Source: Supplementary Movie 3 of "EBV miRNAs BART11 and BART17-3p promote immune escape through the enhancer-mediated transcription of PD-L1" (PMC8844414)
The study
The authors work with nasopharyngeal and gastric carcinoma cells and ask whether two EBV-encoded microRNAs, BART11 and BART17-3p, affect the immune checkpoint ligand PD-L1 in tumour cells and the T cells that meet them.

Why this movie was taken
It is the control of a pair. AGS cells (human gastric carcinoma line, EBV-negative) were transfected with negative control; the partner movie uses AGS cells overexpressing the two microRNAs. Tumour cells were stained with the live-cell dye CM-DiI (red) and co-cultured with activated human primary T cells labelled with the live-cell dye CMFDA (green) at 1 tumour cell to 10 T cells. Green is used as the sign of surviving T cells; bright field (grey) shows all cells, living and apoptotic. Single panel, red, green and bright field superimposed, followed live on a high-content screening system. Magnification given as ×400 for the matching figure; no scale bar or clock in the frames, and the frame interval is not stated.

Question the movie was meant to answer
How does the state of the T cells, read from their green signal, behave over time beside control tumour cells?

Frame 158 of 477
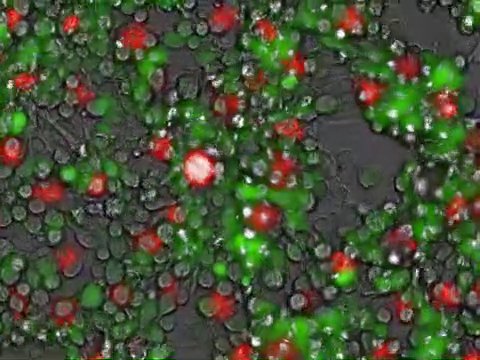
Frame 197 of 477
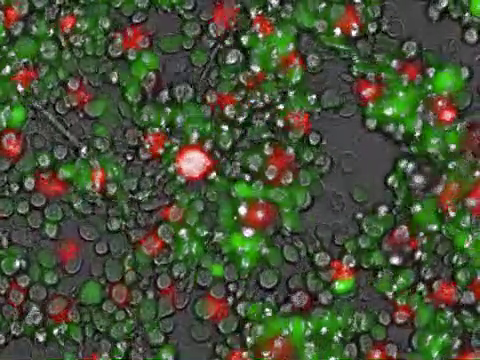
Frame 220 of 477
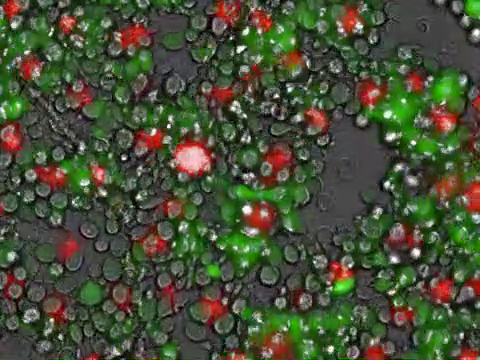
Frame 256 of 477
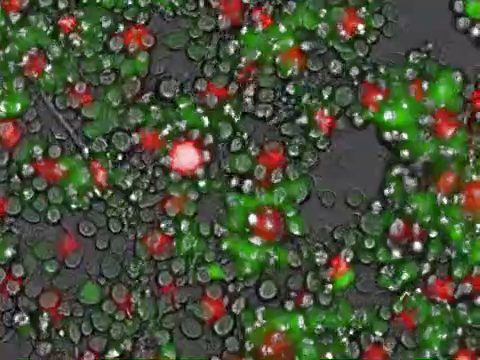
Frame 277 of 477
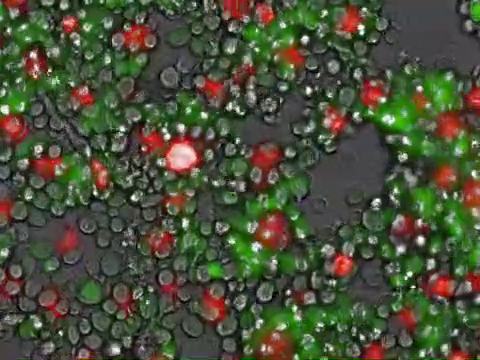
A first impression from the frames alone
Unlabelled round cells sit inside the outline of a tumour cell as persistent 'holes' in its CM-DiI. Seen: round grey cells, one or two from about frame 137 and two to four from about 277, lie within this tumour cell's contour. They are best resolved at 338-449, with CM-DiI weak or absent where they lie. By 477 the CM-DiI area looks more filled in. Established: lymphocytes can dock on, indent or enter tumour cells (cell-in-cell structures). Inference: in an additive overlay, a cell merely lying above should not remove much CM-DiI, so these cells may be indenting the tumour cell or enclosed in it. Cells resting in gaps of an irregular tumour cell, or opaque merging of the channels, remain strong alternatives. The notes do not describe this cell.

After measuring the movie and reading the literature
One round cell in a tumour-cell notch
In one dye-labelled stomach cancer cell, a small round unlabelled cell of unproven identity fills a real gap in the dye that is nearly ringed for about four images and fully ringed in one, which fits a cell sitting in a notch better than one that has been swallowed.

No raw channel, z-stack or cell marker is available, so enclosure cannot be proved or excluded here. What can be said concerns one round cell at one AGS tumour cell: it is nearly ringed by dye in 4 of about 24 real images and fully ringed in 1.

Each real image is held for about 20 frames; against Fig. 7a that is about 5 min per image (inference). Around frame 450 the hole has red excess 5 against 47-82 in all eight surrounding sectors.

The first reader assumed an additive overlay. That is wrong: over bright cells surrounded by red, the median red excess is 43, where additive merging predicts 71, screen-like 38 and lighten 0, and green behaves alike. Bright cells therefore lose much of the dye beneath them on screen alone. After correction, the left and upper 'holes' fail (ratios 0.57-1.0), but the focal one remains, with centre about zero and all sectors above 59 at 440-449.

It is not unique. When the position may shift by 3 px, six-sector holes occur at 72 of 1598 bright cells and at 49 of 4944 non-cell positions; eight-sector holes at 5 of 1598 and 3 of 4944. My earlier zero null depended on fixed positions. The holes are thus more frequent at cells than elsewhere, but uneven dye also makes some. The focal case stands out because it follows the same site for four images.

The dye is a horseshoe at 402-434, a ring at 440-449, open or thin again at 463, and fails the test by 476. Cells near the tumour edge from about 150 may be different ones. I favour a round cell lying in a notch at the same level, since a swallowed cell should have dye above and below it; that is inference without a control. Whether the tumour cell curls or the round cell pushes was not tested.

The round cell's identity is open. It lacks clear green, and its radius of 6 px is at the large end of other round objects (median 4), so size does not show that it is a T cell.

Movie 4 has many such holes (eight sectors: 137 of 3805 against 39 of 11216) and the HONE1 movies almost none (0 of 386, 1 of 404), but one field each and repeated cells forbid comparison.

The paper's figures of this assay (Fig. 7a, Supplementary Figs 12, 18 and 20) score survival and show nothing on enclosure. Immune cells inside carcinoma cells are already well documented (PMC3610684). This is a modest, unproved example of close contact.

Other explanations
1. True internalisation (cell-in-cell), about 12%. For: all eight sectors labelled at 440-449. Against: closed in one real image, open on either side in time, zero residual dye. Not testable without z.
2. Uneven dye, or a cell above or below dye-poor cytoplasm, about 10%. For: non-cell positions sometimes pass (49 of 4944 and 3 of 4944). Against: the focal dye gap follows the round cell over four images; at fixed non-cell positions the centre is usually brighter than the ring (median ratio 1.41).
3. Opaque or lighten merging as the whole cause, about 8%. For: in the hole at 450 R, G and B are nearly equal (127/130/123); additive is rejected. Against: where lighten predicts zero, 82% of 130 main-movie sites keep more than 20. Blending does explain part of the dimming, and nearly all of it for the left and upper cells.
4. The tumour cell's own nucleus or vacuole, or another unlabelled tumour cell, about 5%. For: the object is at the large end of the round objects. Against: it has the bright-rim look of free round cells.

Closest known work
PMC3610684 (opened): immune cells, including T-cell lines and LAK cells, enter many carcinoma lines within 4 h of co-culture, with time-lapse of NK cells inside PLC/PRF/5. Same: lymphoid cells with dye-labelled carcinoma cells. Differs: internalisation shown with two cell dyes and stained preparations; AGS is not in its Table 1. What is left as new: only one possible transient notch contact in AGS, with the inner cell unidentified.
PMC9489212 (abstract opening only): transient tumour-in-tumour structures resisting T cells; the inner cell is a tumour cell.
PMC6563383 (abstract opening only): actin on the tumour side of the lymphocyte synapse; a lead, not a match.

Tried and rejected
Raw R-B as dye amount: rejected, the blend lowers it under bright objects in red and green alike. Band-pass slope of R on B to identify the blend: ambiguous, confounded by tumour-cell shape and clipping. First tally on fixed positions: missed the focal hole and gave a zero null; the shift-tolerant tally finds the focal hole but the null is no longer zero. Left and upper 'holes': fail after correction. Identifying the inner cell by size: fails, radius at the large end. Movie 4 cluster near (190,170), 245-285: the scene is replaced by 345, not counted. Control against miRNA comparison: rejected, one field each and repeated cells.

